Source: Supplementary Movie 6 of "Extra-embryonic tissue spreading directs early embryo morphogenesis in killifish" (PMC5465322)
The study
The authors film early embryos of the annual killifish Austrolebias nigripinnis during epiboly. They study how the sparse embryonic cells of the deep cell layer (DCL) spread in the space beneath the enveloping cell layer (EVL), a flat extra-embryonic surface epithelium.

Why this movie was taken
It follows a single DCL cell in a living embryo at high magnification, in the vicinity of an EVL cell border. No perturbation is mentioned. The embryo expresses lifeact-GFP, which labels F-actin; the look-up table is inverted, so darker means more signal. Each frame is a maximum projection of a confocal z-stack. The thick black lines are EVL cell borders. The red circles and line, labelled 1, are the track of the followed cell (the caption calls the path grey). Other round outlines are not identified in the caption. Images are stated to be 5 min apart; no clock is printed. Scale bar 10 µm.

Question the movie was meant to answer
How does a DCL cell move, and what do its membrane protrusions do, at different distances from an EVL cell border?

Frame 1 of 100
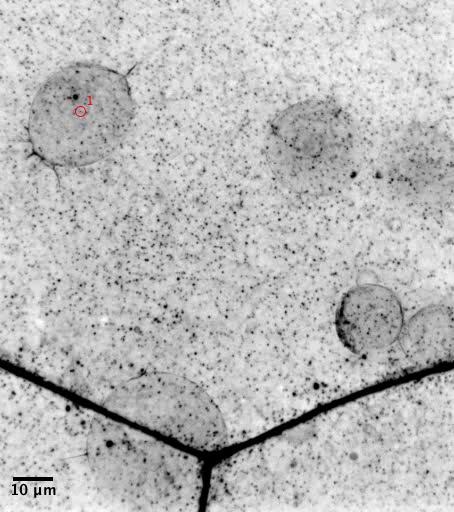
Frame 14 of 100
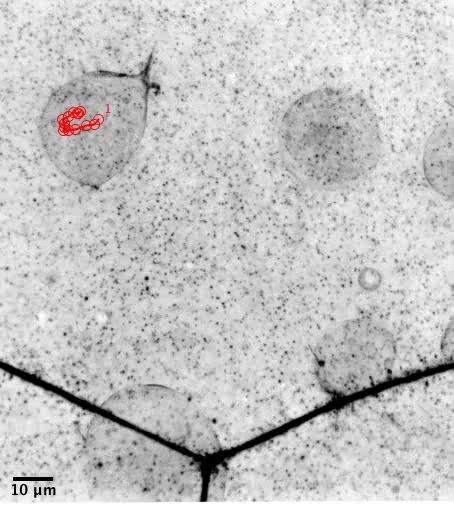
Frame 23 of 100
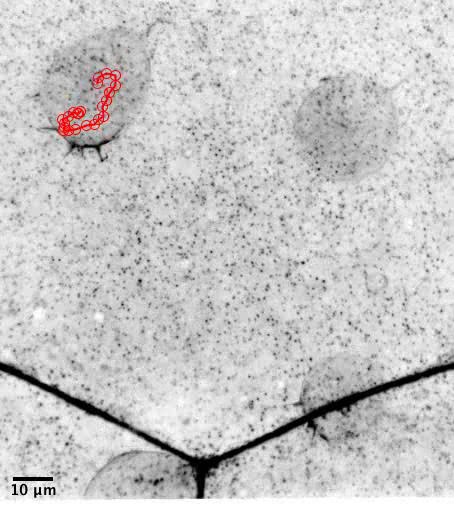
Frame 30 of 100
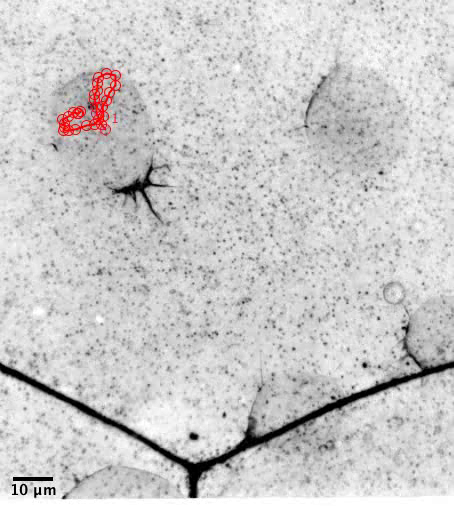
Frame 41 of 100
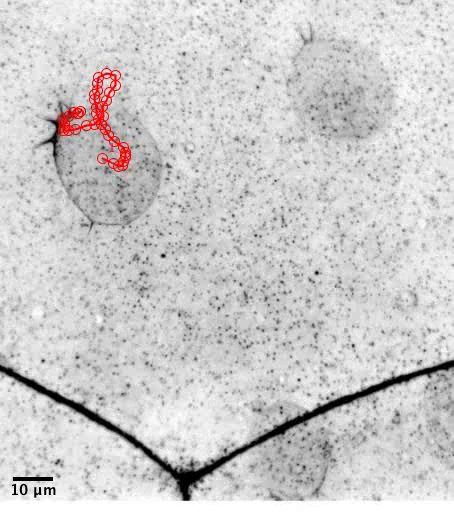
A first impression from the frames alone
DCL cells widen in parallel during the movie, as if flattening. Seen (rough estimates against the scale bar): the upper neighbour widens from about 21 µm (frame 1) to 26 µm (frame 26) and 28-29 µm (frames 46-60). Cell 1 goes from about 25-26 to 29-30 µm, and the small cell from about 17 to 21 µm by frame 14 and more later. The notes treat cell size as constant. Inference: the cells may flatten as the EVL-yolk gap thins, or spread as adhesion to the EVL increases. Flattening would enlarge their contact with the EVL and could contribute to cell 1's straighter late path. Growth in volume is less likely in a cleavage-derived cell. A changing z-range could also mimic it.

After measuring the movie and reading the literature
Cells widen unevenly; the cause is unsettled
Three of three embryonic fish cells look somewhat wider later in the film, but by different amounts, and neither a shared flattening nor re-spreading after cell division could be shown as the cause.

The tests that would settle the cause could not be run or came out against a clear answer. Cell height and the depth of the gap under the EVL need the original stacks. A comparison meant to link widening to division, in Movie 1, found no significant difference between daughters and small undivided cells.

What is seen is modest. In 3 of 3 cells the projected outline tends to be larger later. The followed cell goes from a median diameter of 29.4 to 31.5 µm by thirds, and the upper neighbour from 24.1 to 27.2. The small cell goes from about 17 to 20 µm by hand over 12 frames, but its automatic measurement shows no significant trend. The scale is constant.

The increases are not equal. The followed cell is unchanged between frames 1 and 4. The neighbour may grow quickly at first, but methods disagree: one fit gives 20.7 µm in frame 1, another 25.0, and by hand the cell is 21.6 µm wide and about 24 tall.

The neighbour and the small cell each start beside a similar cell, with dark F-actin spots or a doublet between the two. I infer that they are recent sisters, since almost all DCL cells divide once in this period. The division is not in the movie, and the presumed sisters were not measured. Re-spreading after division would then be natural. In Movie 1, 42 of 61 marked daughters enlarge over 140 min (ratio 1.52), but size-matched undivided cells do too (p 0.10), and an earlier paired test was negative (p 0.18). I put this account at about 40%.

A changing imaging depth is a serious rival at about 30%: the neighbour starts blurred and the image brightens. General flattening is less likely, because undivided cells in Movie 1 show no general widening over three hours and the authors' mean DCL area looks flat.

For the followed cell the paper already reports a larger, flatter EVL contact near the border, from this same movie (Fig. 7e-g). Its small outline gain is compatible with that, though close to measurement error.

One question is left. Fig. 7 rests on a single cell whose border distance and elapsed time change together, and one neighbour here enlarges while leaving the visible border. Its contact was not measured and other borders lie outside the frame, so I rate a time effect at 15%. The searches returned no report of this enlargement, but the finding is ordinary in kind.

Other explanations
1. Changing z-range or focus, about 30% as the main cause; untested. For: the neighbour's fitted edge is 1.3-1.75 µm (the upper limit of the fit) up to frame 16, and mostly sharper later with exceptions; image brightness rises from 186 to about 203 by frame 25. Against: the small cell has a sharp cortex in frame 1, and cell 1 does not change between frames 1 and 4.

2. Thinning gap flattening all cells, about 10%; gap height unavailable. For: 3 of 3 cells trend upward. Against: unequal amounts, no general trend in Movie 1, flat mean DCL area in the paper.

3. Adhesion rising with time rather than with border distance, about 15%; untested. For: the neighbour enlarges while moving away from the visible border (1 cell). Against: borders outside the frame are unknown.

4. Volume growth, under 5%; untested.

5. Measurement error: could account for much of cell 1's 7% diameter gain and makes the small cell's trend uncertain; less likely for the neighbour, whose direction agrees across the polar, ellipse and hand readings.

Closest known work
Nearest, PMC5465322 (source, opened). Same: contact enlargement and flattening of cell 1 in this movie; a division round in nearly all DCL cells. Differs: plotted against border distance for one cell; enlargement of the other two cells is not described.

PMC6842169 (annual killifish FUCCI, passages opened). Same: epiblast cells under the EVL divide and migrate. Differs: spread area is not measured in the passages read.

PMC7614879 and PMC10165398 (abstracts only, a check, not opened). Same: cells re-spread after mitosis. Differs: not fish embryos as far as the abstracts show.

What is left as new is small: uneven projected enlargement of two unfollowed cells, cause untested.

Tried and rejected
Polar contours failed in several frames (cell 1 at 34, 64, 67, 76; neighbour at 72) and were used only as a cross-check. The first ellipse fit was captured by the track overlay and discarded. Second fit: frames 7, 40, 52 excluded after viewing. No synthetic size control was run. Area following elongation in cell 1: not supported (rho -0.36, p 0.05). Aligning Movie 1 to division gave 329 to about 750 µm2, but the number of tracks falls with time; the paired test (p 0.18) and the size-matched controls do not show an effect specific to division. Unmarked divisions in the control group were not checked. Size against path straightness was not tested.

